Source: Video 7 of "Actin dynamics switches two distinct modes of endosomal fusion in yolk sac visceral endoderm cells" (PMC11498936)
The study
The authors use whole E8.5 mouse embryos, whose yolk sac visceral endoderm cells have very large endocytic vesicles, to film individual vesicles live by confocal microscopy and test what actin does in their behaviour.

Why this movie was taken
It is a drug-treatment movie. The embryo (ICR mouse) was treated with 1 µM jasplakinolide, a cell-permeable stabiliser of actin filaments, for 5 min, pulse-labelled for 5 min with Alexa Fluor 488-transferrin (green, marks endocytosed cargo inside vesicles; actin and membranes are not labelled), and filmed with the drug present. Single panel, one focal plane; the paper describes the medium-sized round vesicles at this level as late endosomes, with larger lysosomes deeper in the cell. The caption says filming was at 15 min after labelling, but the text cites this video for 5 min, so the start is unsure. Methods give 40 images 5 or 10 s apart; no clock is printed. Scale bar 10 µm. The white line at the left is not part of the sample.

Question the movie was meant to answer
How do labelled late endosomes behave over time when actin filaments are stabilised?

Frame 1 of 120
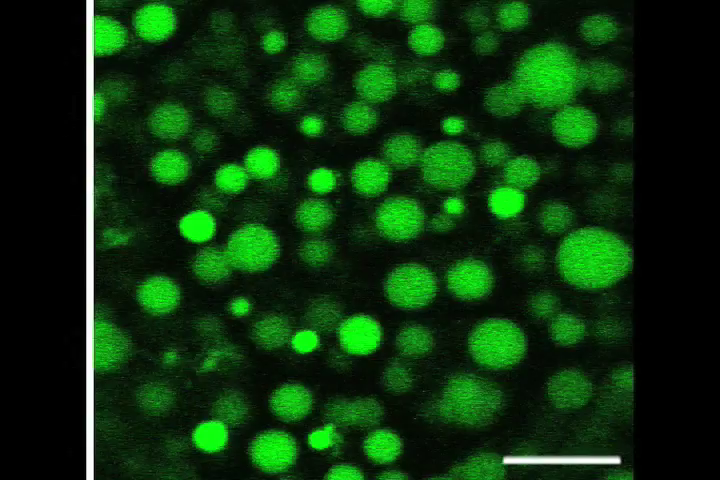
The visceral endoderm is the absorptive epithelium covering the yolk sac, which takes up maternal proteins and degrades them to feed the embryo before the placenta works. From other work, its cells internalise cargo at the apical surface into small endosomes, which fuse into larger late endosomes and finally deliver cargo to big lysosomes deeper in the cell. Actin could help at several steps: pulling or holding vesicles, shaping their membranes, or driving the merging of two vesicles after their membranes fuse. Jasplakinolide locks filaments and can promote their assembly, so the experiment asks whether these steps need actin that can turn over, not merely actin that is present.

Uptake has clearly worked, because transferrin fills the lumens of many endosomes, mostly round and about 2–5 µm across, with a few larger. Their smooth, round outlines suggest taut, swollen compartments. Cargo load differs between neighbours: small endosomes are often the brightest, perhaps holding more concentrated transferrin, although dim, blurred ones may simply lie outside the focal plane. Several endosomes appear to touch, and one small bright one carries a bump that could be a docked partner. Whether such contacts lead to fusion cannot be told from one frame.

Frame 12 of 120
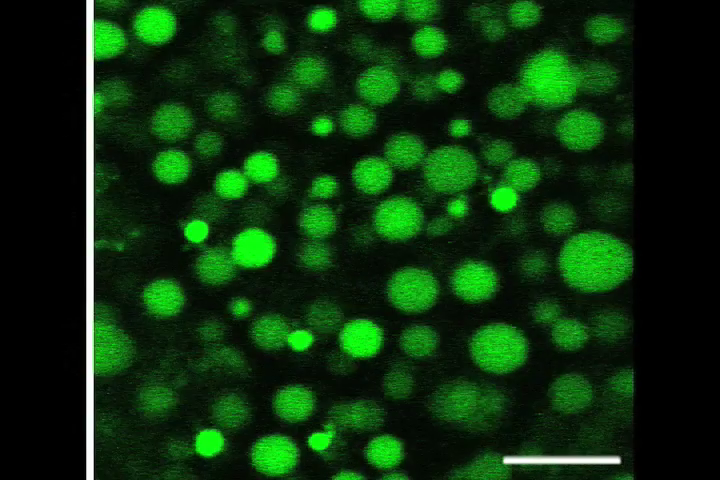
Several endosomes have begun to lose volume in place, and none clearly merge with a labelled neighbour. One large endosome beside a dimmer one held about 4.4 µm across, then brightened and shrank to about 3.8 µm within one or two steps. Two already bright endosomes narrowed from about 3.1 to 2.1–2.4 µm.

Fusion between two labelled endosomes should leave a larger product, but fusion with an unlabelled lysosome below the plane would drain the endosome in view. That fits best: untreated cells in this study brighten and shrink in the same way, which its authors attribute to heterotypic fusion with out-of-focus lysosomes. No recipient is visible here yet. Brightening probably means fluid leaves faster than transferrin, through the opening or across the membrane. Small labelled specks beside some shrinking endosomes might be buds, tubules or docking partners.

Most other endosomes kept their places and roundness, and the touching bright pair stayed separate. Contact alone has not led to fusion here, but the study's earlier-stage movie with the same drug does show endosome–endosome fusion, so the drug cannot be said to block it.

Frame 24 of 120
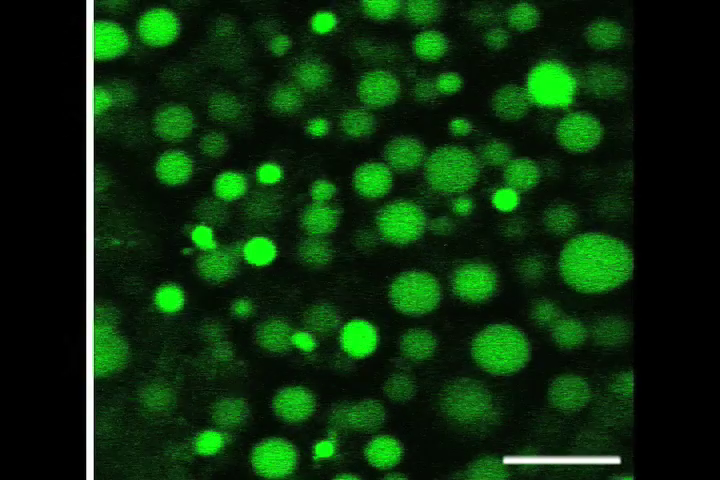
A subset of endosomes is emptying while the transferrin left inside becomes more concentrated. The endosome that had already dropped to about 3.8 µm brightened further and shrank stepwise to about 2.8 µm, while at least three others, including one of the touching pair and the large blurred one near the top, also became smaller and brighter. Drifting out of focus should dim them instead. If near-spherical, that endosome lost roughly 60% of its volume in this interval, most simply by slow drainage into a lysosome below the plane, though water loss across the membrane could add to it.

Shrinkage leaves surplus membrane, which must fold, leave or pass into the fusion partner. Fittingly, two already small, bright endosomes lost their roundness; one grew a short projection toward a dim neighbour, possibly a tubule. A docked vesicle remains possible.

That neighbour gained no obvious label, so transfer to it is not shown. Most other endosomes barely changed, so the process begins endosome by endosome. Untreated cells show the same selective shrinkage, so stabilised actin is not its cause.

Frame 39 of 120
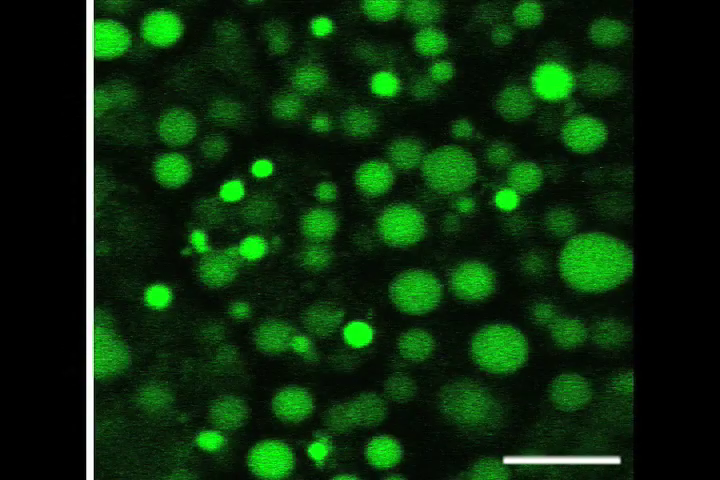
Shrinkage is spreading to new endosomes, each starting at its own time. One round endosome held about 3.3 µm until late in the interval, then contracted to 2.4 µm and brightened over about three steps. That is roughly a 60% volume loss if near-spherical. The remaining member of the touching pair did the same, going from about 2.6 to 2.1 µm, and the large bright one near the top went from about 4.3 to 3.6 µm. The delayed start and quick first phase fit an opening forming to a lysosome below the plane, with fluid escaping ahead of transferrin; that partner is not resolved here.

Endosomes that were already bright kept shrinking, several with faint specks or short extensions beside them, possibly membrane buds or tubules. The endosome with the projection became smaller and two-lobed, while another irregular one shrank and dimmed. These may be delivering transferrin after concentrating it, although a shift out of focus could also dim them.

The large dim endosomes barely changed, and none clearly enlarged or merged. Stabilised actin therefore does not prevent shrinkage from starting.

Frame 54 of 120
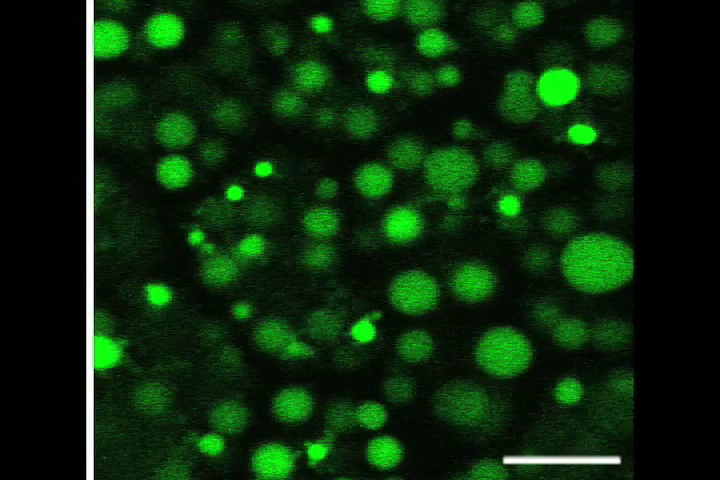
Emptying is recruiting more large endosomes. One round endosome held about 3.5 µm early on, then shrank over about four or five steps (20–50 s, depending on the interval) to a bright oval about 2.6 by 2.0 µm, a loss of roughly 70% of its volume. Another went from about 3.4 to 2.2 µm, one at the field centre began shrinking from about 3.6 to 3.0 µm, and one cut off by the field edge also shrank and brightened. Several starting close together, yet not in step, fits each endosome opening to a lysosome separately.

Staying mostly round while losing so much volume means surplus membrane must leave, fold or merge into the partner almost as fast as the contents do. The oval one may have outpaced that removal. The 2.4 µm endosome shrank to about 2 µm as a beaded projection became clear, probably a tubule or bud, though a docked vesicle is possible.

The first endosome seen to contract has now started to dim, while steady ones lost only a few per cent. One dim endosome gained a second lobe that persisted; docking, fusion or a neighbour entering focus all fit. The largest endosomes kept their size.

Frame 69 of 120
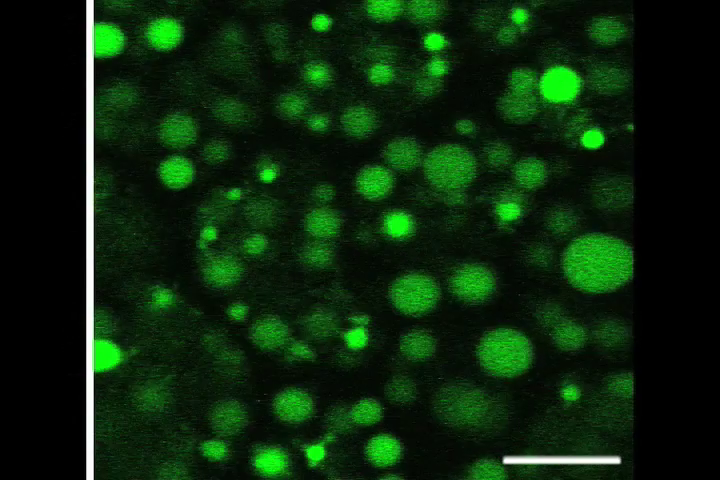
Shrinking endosomes now pass from concentrating transferrin to losing it, and for one of them a likely recipient appears. An endosome that was about 2.1 µm across dimmed by about a third, while a dim round body about 5 µm across, lying against it in the same region, became visible and grew slightly brighter. That is what delivery into a larger, previously unlabelled lysosome would look like, although one plane cannot show the opening between them.

New endosomes continue through the first stage: the one at the field centre contracted further, from about 3.0 to 2.4 µm, and two others fell from about 2.5 to 1.9 and from 2.2 to 1.6 µm. Several small, bright ones dimmed as they shrank or turned irregular, some with faint labelled fragments beside them. Steady large endosomes dimmed by only about 3%, so bleaching does not explain this; buds or tubules, or slipping out of focus, could contribute.

The endosome that had become oval rounded up at about 2 µm, so membrane removal caught up with emptying. The dim two-lobed one now reads as two round bodies, so docking or overlap fits better than fusion. Stabilised actin permits cargo loss as well as shrinkage.

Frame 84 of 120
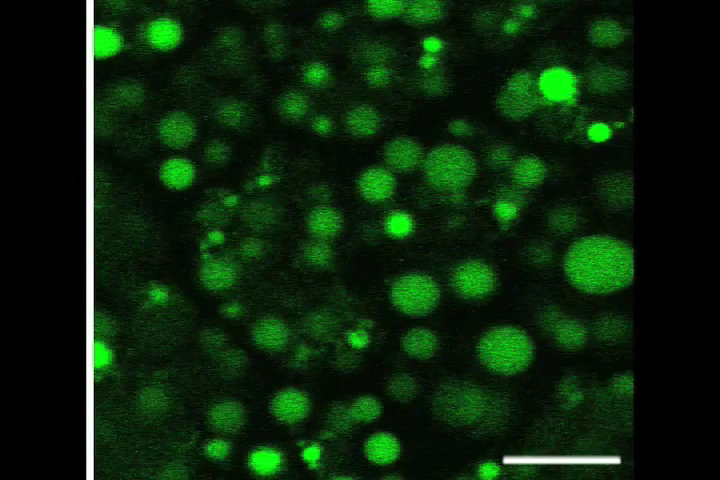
Emptied endosomes are breaking down into small labelled pieces, the last step before they disappear. A bright one about 1.4 µm across sprouted short extensions, became two-lobed, then dimmed into irregular specks. A second faded among neighbouring fragments, and a third near the scale bar turned into a faint cluster. Mere defocus should blur, not add sharp specks. The pieces may be leftover membrane as contents pass into a lysosome, or buds and tubules carrying transferrin elsewhere; from other work it recycles with its receptor through tubules, but no destination is visible for these.

The dim body about 5 µm across, next to the shrinking endosome below which it appeared, is now roughly 30% brighter than before it became visible, while steady endosomes dimmed. This supports delivery into a lysosome.

Earlier stages continue: an endosome cut by the lower field edge contracted from about 3 to 1.8 µm and brightened, and the brightest large one gained small bumps. Two small bright endosomes near the top came together and now touch, without losing their separate outlines. The dim pair shows little notch between its bodies, so overlap or slow fusion both fit. Stabilised actin permits late breakdown too.

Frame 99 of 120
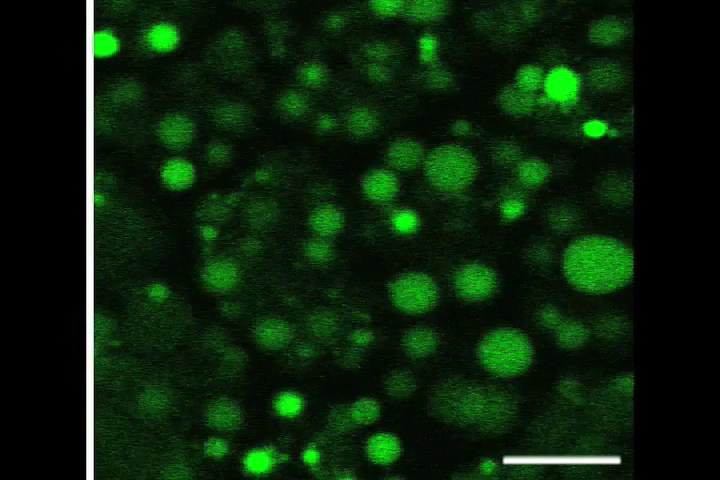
The system keeps running the same sequence: endosomes shrink, then fade or disperse. One in the lower part of the field held about 2.9 µm, then shrank to 2.2 µm over several images, losing over half its volume if near-spherical. Its signal rose about 1.5-fold early in this contraction, less than the more than twofold rise expected if all transferrin had stayed. Some cargo therefore probably left with the fluid, as drainage into a lysosome would predict. Its bright neighbour also shrank slightly and put out an extension, perhaps surplus membrane leaving with some cargo.

Further along the sequence, the bright endosome cut by the field edge dropped sharply in size and signal mid-interval, leaving small remnants. Earlier fragments faded too, which fits carriers moving off, delivery completing, or drift from the plane.

The dim pair has separated again into two clear bodies: the upper is round, smaller and brighter, so it was docked or overlapping, and it contracts independently. The two touching bright endosomes near the top became one continuous, elongated, dimmer body; this could be fusion, or two bodies pressed together below what the image resolves. The largest endosomes kept their size.

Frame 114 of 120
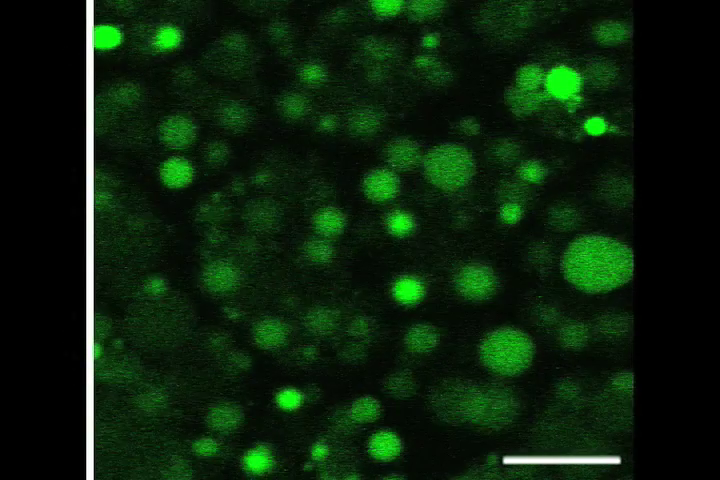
Another large endosome, until now slow to change, has emptied quickly. Just below the field centre, it shrank from about 3.6 to 2.4 µm in about three steps (15–30 s) and then held that size, staying round as its transferrin brightened. That is roughly a 70% volume loss. Keeping all its transferrin would have tripled the signal, but it rose only about 1.5-fold during the drop, so perhaps half left with the fluid. This fits an opening to a lysosome better than water loss alone. A slightly smaller neighbour barely changed, so the trigger acts on individual endosomes, perhaps through their maturation or meeting a lysosome.

The elongated body near the top separated into two spots that dimmed and moved apart; two bodies that never merged, or fission, now fits better than lasting fusion. Another small bright endosome near the lower edge became elongated and dimmer beside fine specks, while its larger neighbour lost its extension and rounded up. The brightest endosome carries a small projection along one side.

At the field edge, a broad dim body now spreads where the bright endosome vanished, possibly the lysosome that received its cargo. No clear fusion of labelled endosomes occurred, and the two largest kept their size.

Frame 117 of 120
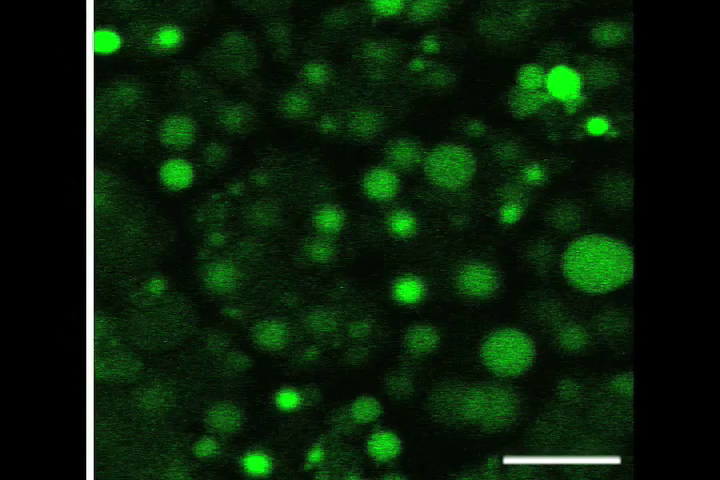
Over what is probably a single image step of 5 or 10 s, late-stage endosomes keep remodelling while swollen ones hold still. The small endosome near the lower edge, already elongated, has become tapered and slanted, consistent with membrane being drawn into a tubule. The two spots near the top keep about the same separation, roughly 2 µm, but the upper one dimmed sharply while the lower did not, so they lose signal independently, as separate bodies would. The bright remnant at the field edge has vanished, by dispersal, delivery or leaving the plane, while the broad dim body beside it remains.

The brightest endosome's projection stays as a small bump against its side, either a bud or a docked vesicle.

The endosome that had contracted to about 2.4 µm stayed near that size, and the largest ones did not change. Rapid emptying in that endosome has therefore given way to a slow phase. No fusion between labelled endosomes is visible.

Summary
Visceral endoderm cells had loaded transferrin into round, swollen late endosomes. Over the 40 images (about 3–6.5 min, depending on the interval), individual endosomes emptied asynchronously, first concentrating cargo and then losing it. One spanned about 4.4 µm at frame 1 and 2.8 µm, much brighter, by frame 24 (40–80 s). It was about 2 µm and dimmer at frame 69 (115–230 s), and nearly gone by frame 99 (165–330 s). Beside another shrinking endosome, a dim round body about 5 µm across gained signal from about frame 60, as a lysosome receiving cargo would. Untreated cells in this study shrink, brighten and vanish similarly, attributed there to fusion with lysosomes below the plane. That is the best reading here, although no opening is visible. Other endosomes started late: one below the field centre held about 3.6 µm at frame 99, then reached about 2.4 µm by frame 108. The largest, about 5.5 µm, kept its size. The cells ended with smaller, fewer bright endosomes.

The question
With actin filaments stabilised, many late endosomes still shrink, brighten, dim and fragment (frames 1, 24, 69, 99), so heterotypic fusion with lysosomes probably still begins and proceeds. It may finish more slowly: eight endosomes here took about 6–14 images to fade from 80% to 30% of peak signal, against three or fewer images for three untreated ones. Frame intervals are uncertain and each condition is one movie, so this is suggestive only. I saw no clear fusion between labelled endosomes. Touching pairs separated or shrank independently, and the elongated body near the top at frame 99 was two spots by frame 117. A blurred body in the lower field broadened by frame 99; overlap or out-of-focus fusion there cannot be excluded. The drug does not abolish endosome–endosome fusion, because the study's own movie at 5 min shows it. Actin and drug efficacy are not visible here.

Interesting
1. The last stage looks drawn out, with remnants and specks lingering. Actin turnover may help an endosome's final collapse into the larger lysosome. Earlier work, cited in PMC10629499, found that disturbing actin turnover disrupts lysosome formation in these cells. Confidence is low to moderate; matched frame intervals, several embryos and a lysosomal membrane marker in z-stacks would test it.

2. Endosomes brighten while draining, yet by less than full retention of transferrin predicts: one lost about 70% of its volume while its signal rose only about 1.5-fold. Fluid may escape faster than protein through a narrow opening, or water may also cross the membrane. In other cells, delivery to lysosomes occurs by transient kissing or complete fusion (PMC5026700). Unsaturated imaging of large and small fluid tracers together, with lysosomes prelabelled, could separate these.

3. Neighbouring endosomes start at very different times: near the field centre, one emptied between frames 99 and 108 while its neighbour changed little. Endosome maturation, or chance contact with a lysosome, could explain this. The asynchrony is clear, its cause is not. Rab5/Rab7 and lysosome markers, with cell borders labelled, could separate these.

